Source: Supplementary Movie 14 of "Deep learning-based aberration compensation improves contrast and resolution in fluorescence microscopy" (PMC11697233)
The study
The authors train neural networks to compensate computationally for optical aberrations in 3D fluorescence images, and test them, alone or chained with other networks, on several samples and microscopes.

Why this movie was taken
It applies a multi-step pipeline to a nuclear label. A live C. elegans embryo with a fluorescent histone marker in nuclei was imaged by light-sheet microscopy (diSPIM, 1.1/0.67 NA) from the bean stage onward. The text calls the marker GFP-histone; the likely strain, BV514, is listed with mCherry-histone. Four greyscale panels show the same recording, left to right: raw single-view data; Step 1, DL DeAbe (aberration compensation); Step 2, DL Decon (deconvolution); Step 3, DL Expan (trained on expansion microscopy data). Panels 2-4 are network predictions; by default the network normalises each time point separately. Volumes every 5 min, about 1.2 s each; printed clock 0 to 665 min. Scale bar 5 µm. Whether frames are projections or single planes is not certain.

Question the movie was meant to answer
How do the nuclei look in the raw data and after each processing step, over the course of the recording?

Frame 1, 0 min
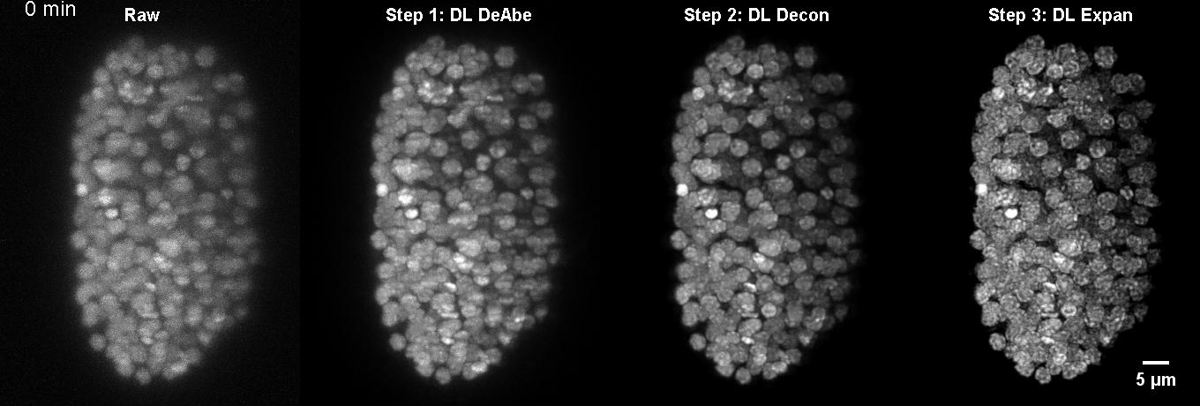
The subject is a living C. elegans embryo inside its eggshell, its nuclei marked by a fluorescent histone that is built into chromatin, so the signal reports where DNA is and how tightly it is packed. From other work, divisions largely stop as the embryo reaches the bean stage and morphogenesis takes over: the epidermis encloses the body, and its contracting actomyosin squeezes the bean into a long, folded worm (PMC13072950). Muscle twitching starts later, and will test a volume that takes about 1.2 s to record. The experiment asks how well nuclei can be resolved through this crowded, later moving tissue, in raw data and after each network step.

At 0 min the embryo is probably still before the bean stage: it is a compact ovoid with no indentation or fold, filled with large, mostly round interphase nuclei. A few small, intensely bright bodies, visible even in the raw data, mark condensed chromatin: the short bars are probably metaphase plates, while the compact round ones could be apoptotic cells. One frame cannot separate these. The view is probably a projection, so nuclei at different depths overlap; they blur together in the raw view and separate after processing, but the fine chromatin texture in Step 3 is a network prediction, not independent evidence of chromatin organisation.

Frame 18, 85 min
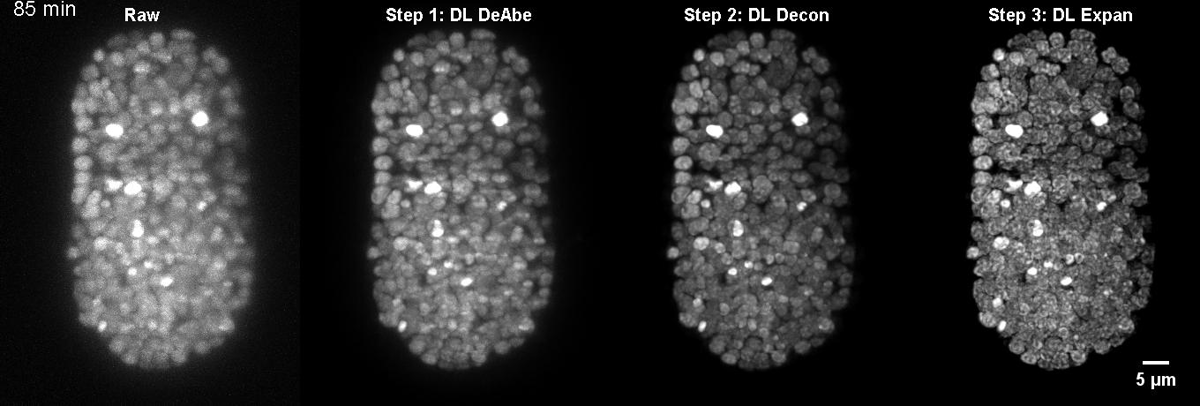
The embryo is still proliferating, and a late wave of mitosis passes through it. Thin, condensed chromatin bars recur among interphase nuclei and are most numerous around 40 min, especially in one half, consistent with a partly synchronous round of division. By 85 min the nuclei look smaller and more tightly packed, as expected when cells divide without growing inside a fixed eggshell.

One lineage stands out. A bright nucleus with clumpy, prophase-like chromatin at 30 min gives way to two adjacent bright bodies by 35–40 min, probably its daughters. They can be followed in every view as they move apart to opposite sides, to roughly 16 µm by 85 min. This uses the printed scale bar, by which the embryo is about 69 × 39 µm against a usual 50 × 30 µm (PMC9448323), so true distances may be about a quarter smaller. The two stay compact and bright, too long for ordinary telophase. Arrested, condensed chromatin, strong marker expression or early death could explain this; their identity is unresolved. The other compact bodies at 85 min may be mitoses or apoptotic corpses. No body fold or elongation is visible yet.

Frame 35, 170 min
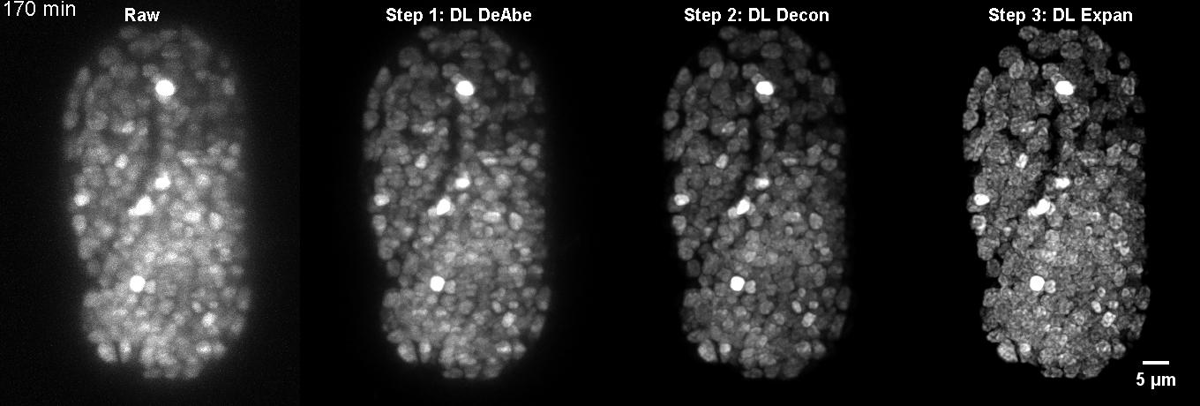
The embryo now switches from proliferation to shaping its body. Condensed bars become sparser by 115 min, suggesting that division is tapering off. A waist begins by 100 min and is deepest around 140 min, when it is only about 60% as wide as the broad, densely packed end, probably the neuron-rich head; the other end is narrower and posterior. At 115 min, thin nuclei lie in a ladder across the midline of the waist. This would fit dorsal epidermal cells intercalating, but with uncertain depth other midline cells, including those closing the ventral side, cannot be excluded.

The embryo keeps nearly the same orientation until 155 min. By 160 min it has rolled within one interval, and an oblique cleft appears beside a narrow column of nuclei. The cleft is probably the first body fold seen from the side, so the roll revealed a bend that had been forming as the waist. In other work, epidermal actomyosin contraction drives this first elongation (PMC13072950).

The paired bright bodies stay on opposite sides of the waist until 135 min, then draw together in the view, to under 6 µm at 150 min and almost overlapping by 165 min, as expected if turning brings left and right partners into line. Two more compact, bright nuclei, at the edge of the waist and within the head, persist in place from 80–95 min. Such persistence makes corpses unlikely for all four.

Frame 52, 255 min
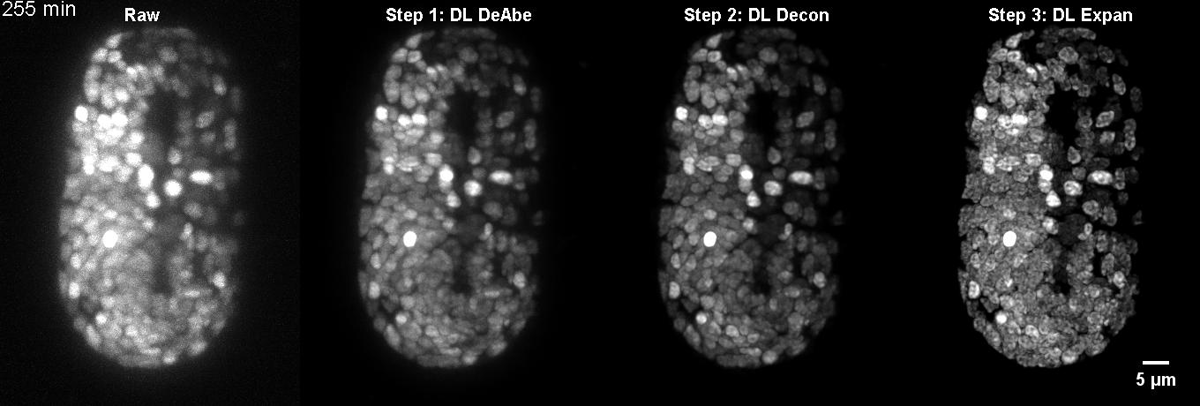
The embryo has become motile while it continues to fold. A notch near one end at 185 min and a bulge on one flank at 200 min are modest changes, and the nuclei stay largely in place from 190 to 200 min. Between 200 and 205 min the whole arrangement changes, and afterwards most 5-min views differ strongly: an S-shaped body at 210 min, then two parallel arms separated by a long cleft at 225 min. Elongation alone could hardly produce and undo such views so quickly, so the embryo is probably rolling and bending inside its eggshell. In other work, body-wall muscle starts twitching around 1.7-fold (PMC13072950); these 5-min snapshots cannot show single twitches. The long cleft strengthens the case for a folded body.

At 255 min, nucleus-poor spaces lie between a densely nucleated region and a sparser one, probably gaps between body segments. The streaked raw signal at 210 and 240 min could be movement within a volume or deep-tissue blur; processing cannot settle which.

The bright pair seen earlier can be followed: its members touch at 175–180 min, reach one pole at 185, slide down the flank by 200 and are probably the two bright nuclei in sparse tissue at 205–215 min, about 5 µm apart. Nearly three hours of life make corpses or ordinary mitoses unlikely.

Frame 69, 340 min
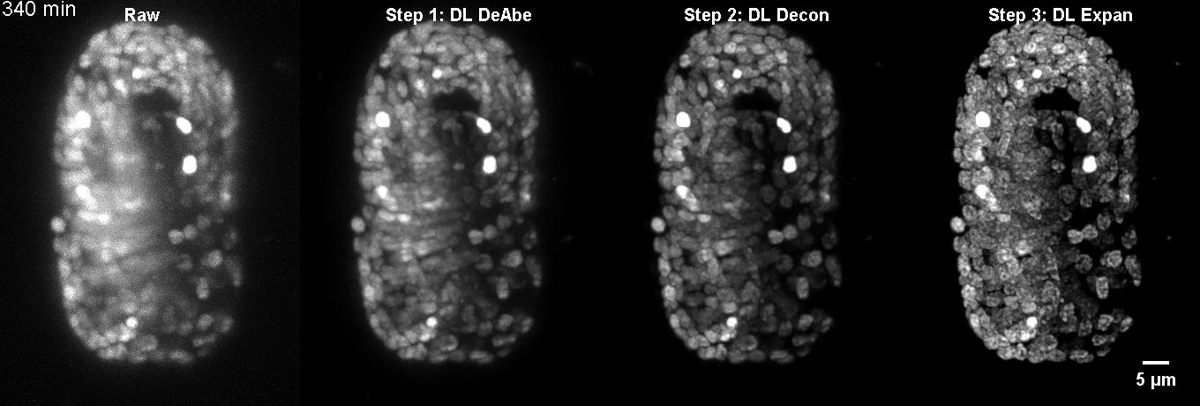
The embryo's muscles are probably now bending body segments within single recordings, while the animal stays folded and keeps rolling. The nucleus-dense segment, probably head, lies on one flank at 255 min and the opposite one at 285 and 300 min; at 310 min a long oblique cleft separates two arms.

At 310 min, nuclei in one stretch of body are drawn out while those in the adjacent arm stay round. At 340 min, mid-body nuclei smear into parallel streaks across the embryo while others stay crisp. Local, directional smearing favours movement over the deep-tissue blur I left open, and suggests that segments contract semi-independently. The networks sharpen these streaks into bars or textured nuclei, whose shapes should not be trusted.

A pair of intensely bright bodies recurs in nucleus-poor body at 270, 310 and 340 min. If these are the same cells, they are probably long-lived, strongly labelled cells rather than corpses, which in other work are usually cleared within about an hour.

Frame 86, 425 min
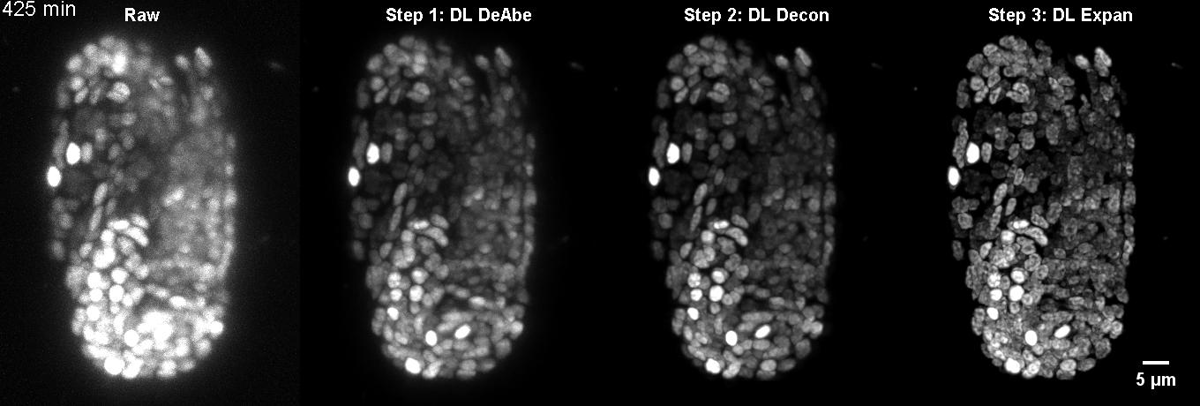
The embryo keeps rolling and is probably still elongating, with some cells now lined up along its stretched body. At 370 min, narrow nuclei form two or more parallel files along one flank; at 410 min, similar files run lengthwise through the mid-body, beside a long cleft between arms. These nuclei have discrete edges even in the raw data, so their shape is probably real, unlike the streaks at 340 min. Body-wall muscle, which in other work forms paired rows, or elongated epidermis would fit, but a histone marker cannot tell which.

The brightest, most densely nucleated region lies at one pole at 355–380 min, the other at 410 and back at 425. This fits continued turning, although depth also affects brightness. Body length cannot be measured from these overlapping views.

A very bright pair, 5–8 µm apart, recurs at 355, 370, 390 and 425 min, always in the sparser tissue, strengthening the case for long-lived cells. Its spacing resembles that at 340 min, but I cannot trace it view by view through the turning between 395 and 420 min.

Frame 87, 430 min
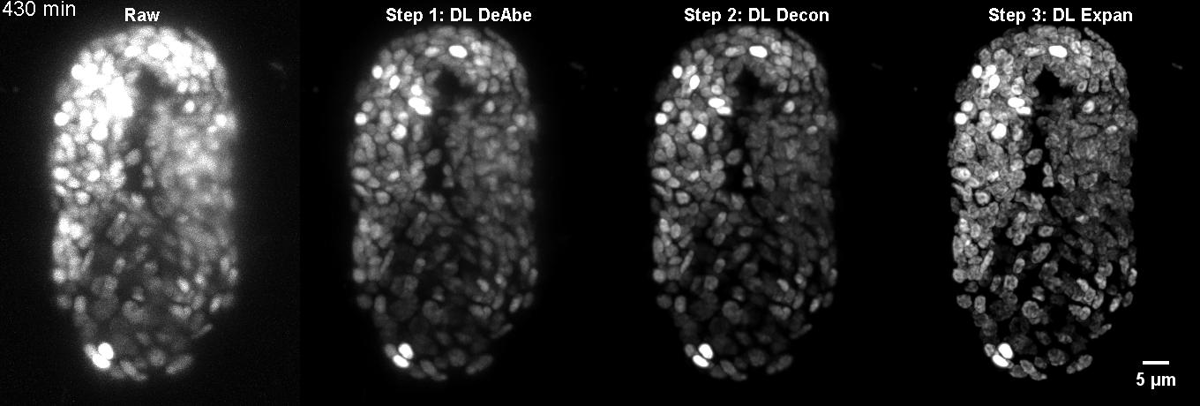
The embryo has rearranged itself inside its eggshell within one 5-min interval, so it is probably strongly motile. Its brightest, most densely nucleated region, probably the head, lay at one pole at 425 min and occupies the opposite pole and adjoining flank at 430 min. A simple roll about the long axis would not swap poles, so the worm has probably slid around its own folds, driven by body-wall muscle. Alternatively, turning could have hidden one dense segment and exposed another. Most superficial nuclei remain discrete in the raw data, so this volume probably caught little movement.

A very bright pair now lies almost touching at the pole opposite the dense region, instead of 5–6 µm apart on the flank. If these are the same cells, bending or a changed viewing angle could explain the closer spacing.

The sparse body segment now shows several faint, round nuclei roughly one and a half times the diameter of their neighbours. They may be intestinal, whose nuclei are known to be large, but histone alone cannot establish this.

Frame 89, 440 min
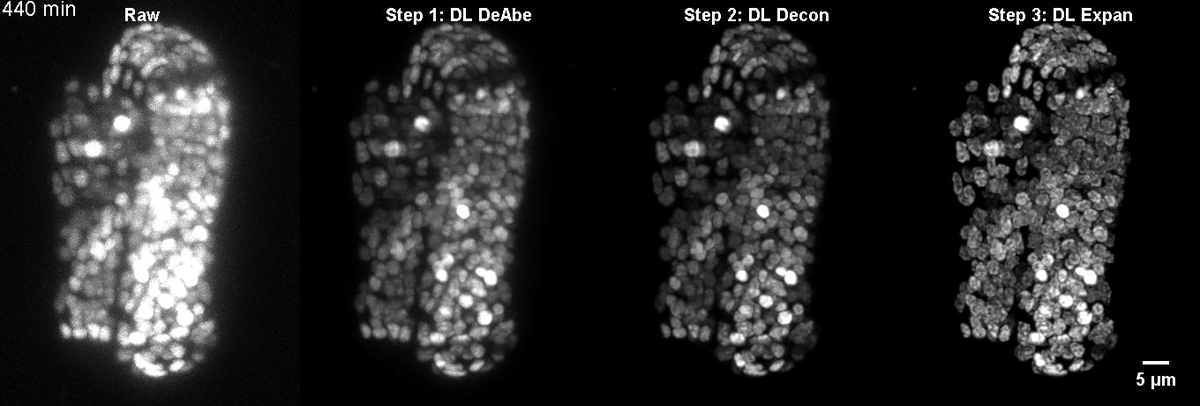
The embryo keeps sliding and bending inside its eggshell. The nucleus-dense segment, probably the head, stays at the same end from 430 to 435 min but fills the opposite half by 440 min, a second swap within 10 min that suggests the animal travels to and fro rather than turning steadily.

At 435 min the worm is bent into a U. Slender nuclei form parallel files along one arm and continue around the bend, so these cells follow the body's long axis. This strengthens the earlier reading of muscle or elongated epidermis, though histone still cannot choose between them.

Two very bright nuclei stay in the sparse segment throughout, opposite the dense one, and move with it, so they are probably the same cells, fixed in one body region. Their spacing opens from almost touching to about 8 µm by 435 min and stays similar at 440, probably through bending or changed viewing angle. Primordial germ cells, known to stay adjacent, therefore seem a less comfortable guess.

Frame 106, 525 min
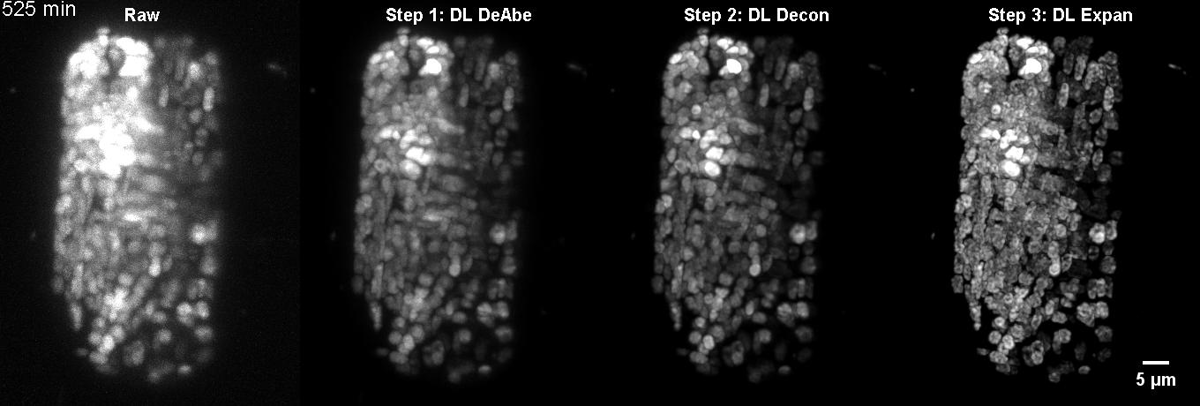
The embryo is now folded more deeply, with at least three body stretches side by side at 480 min: a dense arm curving around one pole, a narrow central column of nuclei, and a sparser outer arm. This is the packing expected as a worm elongates within a fixed eggshell, probably towards threefold, although overlapping views still prevent measuring its length.

The dense segment ends bluntly beside sparse tissue at 455 and 480 min, with flattened nuclei capping it at 455. This is probably the head's free end, supporting the earlier identification. The dense region occupies one pole at 495 min and the opposite pole at 525, so travel inside the eggshell continues.

Muscles probably still bend segments during recording: mid-body nuclei smear crosswise at 470 and 525 min while others stay discrete, so network-drawn shapes there are unreliable.

A bright pair recurs at 470 and 480 min, about 6–8 µm apart, but cannot be followed securely to 525.

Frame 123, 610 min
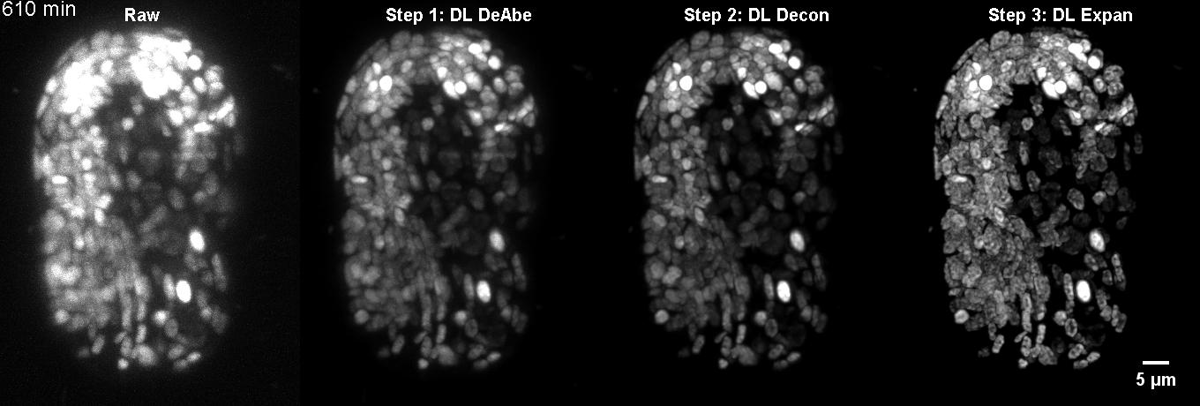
The embryo remains highly motile and folded inside its eggshell, with no sign of hatching. Its nucleus-dense head keeps changing poles, lying at opposite poles at 540, 555, 570 and 580 min, mid-body at 595, then arched around one pole at 610, although it stays near one pole from about 550 to 565. This fits muscle-driven sliding back and forth better than steady rotation, though turning probably contributes. In other work, late embryos crawl forward and backward with pauses, and head cells range through the whole eggshell while posterior cells are more confined (PMC9448323), which supports calling the travelling dense segment the head.

The head's free end is now better supported. Flattened, bright nuclei close off the dense segment beside sparser tissue at 555, 595 and 610 min, possibly the epidermal or support cells of the head tip. Slender nuclei curve around a bend at 580 and form files at 595 and 610, so cells still follow the body's axis.

Movement probably blurs one flank at 580 min while nearby nuclei stay discrete. At 610, the volume looks largely still, and large, faint nuclei reappear in the sparse, possibly intestinal segment.

A very bright pair lies about 6 µm apart at 555 min and 10 µm at 570 and 610. If these are the same cells, their survival is clear, but their identity is not.

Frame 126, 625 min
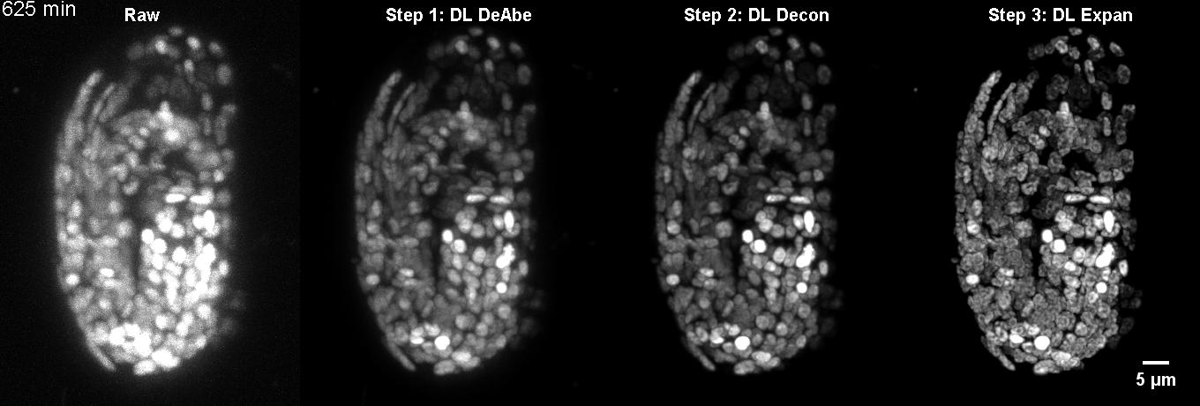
The embryo keeps sliding to and fro inside its eggshell, and it now returns close to a posture it has just left. Its nucleus-dense head, arched around one pole at 610 min, is curled at the opposite pole by 615, its blunt tip facing mid-egg. At 620 the densest nuclei crowd the first pole again, and by 625 the head is back at the 615 pole with its tip again facing mid-egg, but shifted toward one flank, with flattened, bright nuclei capping the tip beside a dark gap. The eggshell and neighbouring folds may favour certain packings, but unrelated views can match about as closely, so this one return does not show it. It does strengthen the identification of the head's free end.

Very slender nuclei lie in parallel files along one flank at 620 and 625 min, discrete in the raw data, so they probably belong to stretched cells, muscle or epidermis. Deeper or moving tissue blurs part of the 620 volume.

A very bright pair lies about 6 µm apart at 620 but cannot be singled out among the bright head nuclei at 625. Hatching has not occurred.

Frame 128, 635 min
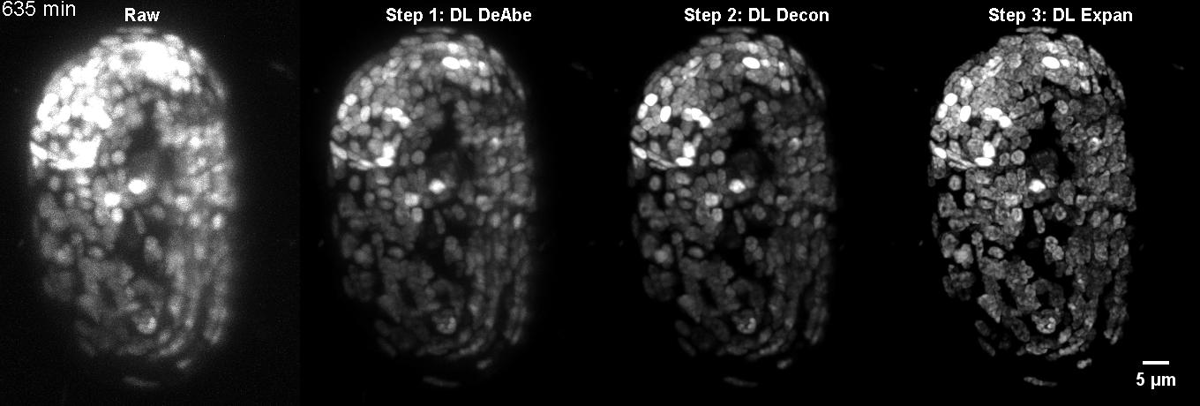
The embryo combines rolling with sliding inside its eggshell, and its head returns to the pole it occupied at 610 and 620 min. At 630 min the nucleus-dense head stays at its 625 pole but lies along the opposite flank, probably through a roll about the long axis. By 635 it arches around the other pole, its blunt tip again closed off by flattened, bright nuclei beside sparser tissue. The arch resembles 610 min, but the tip now lies on the opposite flank, as if the fold had turned over, so the posture itself has not been repeated.

Slender nuclei form oblique files at 630 and files along the flank facing the head at 635, some curving around the far pole, so the stretched cells follow the folded body. Part of that flank is smeared crosswise in the raw data at 635, probably by movement.

A very bright pair about 5–6 µm apart reappears beyond the head tip at 635, but cannot be traced through 630. One lies beside a large, faint, possibly intestinal nucleus. Hatching has not occurred.

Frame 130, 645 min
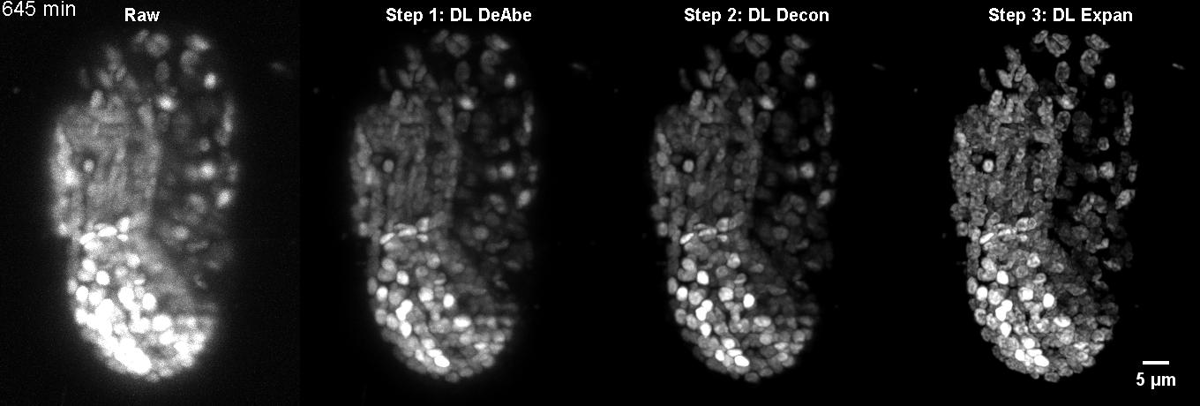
The embryo keeps driving its folded body to and fro inside the eggshell, in unequal steps. Its head stays arched around the same pole from 635 to 640 min while its blunt tip shifts from the flank toward that pole, then by 645 it lies at the opposite pole. Flattened, bright nuclei again cap the tip, now pressed against another body stretch at a shallow notch in the outline. Late embryos in other work alternate directed crawling with pauses (PMC9448323), but three snapshots cannot show whether this worm paused.

At 640 part of the body was probably nearly still: slender nuclei curve around the far pole in discrete, concentric files even in the raw data, following the bend, while one flank beside the head is blurred. At 645 the stretch facing the head tip shows only blurred lengthwise streaks, while one round nucleus within it stays distinct. Lengthwise sliding is likely, though crowded slender nuclei could contribute.

The sparse segment now contains several moderately bright nuclei but no pair that clearly outshines the rest. The usual pair may lie deeper or be hidden, so I cannot place it here. No body part lies outside the egg-shaped outline, so hatching is not evident.

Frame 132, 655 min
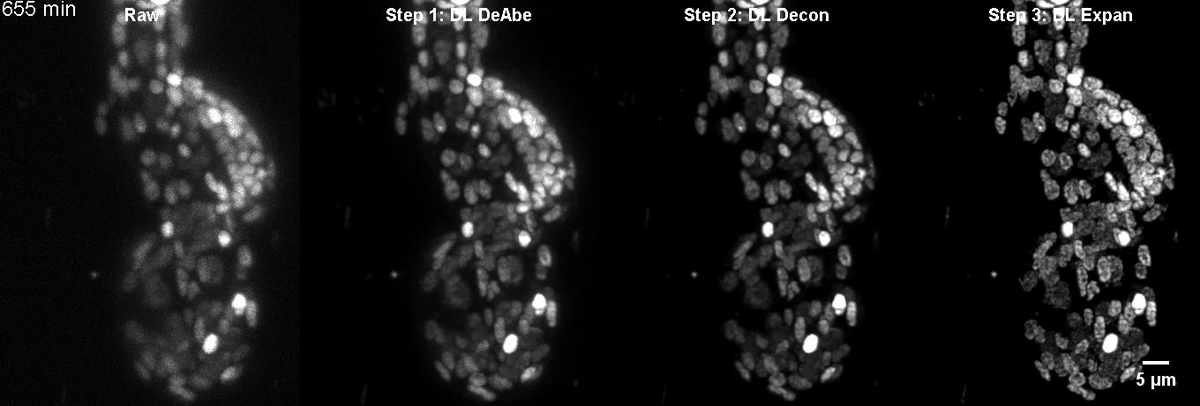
The animal is now hatching: between 650 and 655 min its body breaks out of the egg-shaped outline that had confined it. At 650 it is still fully packed, with the dense head curled at one pole. By 655 a narrow, tube-like stretch runs past the opposite pole and out of the field, and a dense crescent of small nuclei bulges several micrometres beyond the former flank, while sparser body still fills the original pole. Since the eggshell is unlabelled, complete escape cannot be judged. In other work, a chitinase needed to degrade eggshell chitin (PMC8174485) weakens the shell, and muscle-driven movement probably helps rupture it. Sustained movement began near 205 min, so hatching follows about 7.5 h later, against roughly 6.5 h from first contraction in other work (PMC9448323); imaging did not stop development, though temperature is unknown.

With fewer folds overlapping, nuclei are discrete even in the raw data. Slender nuclei flank large, faint ones, strengthening the intestinal guess. A very bright pair stands out in the sparse segment, about 7 µm apart at 650 and 10 µm at 655, with at least two dimmer bright nuclei nearby, so the recurring pair probably persists alongside other bright cells. The head may be beyond the field or include the crescent; I cannot tell.

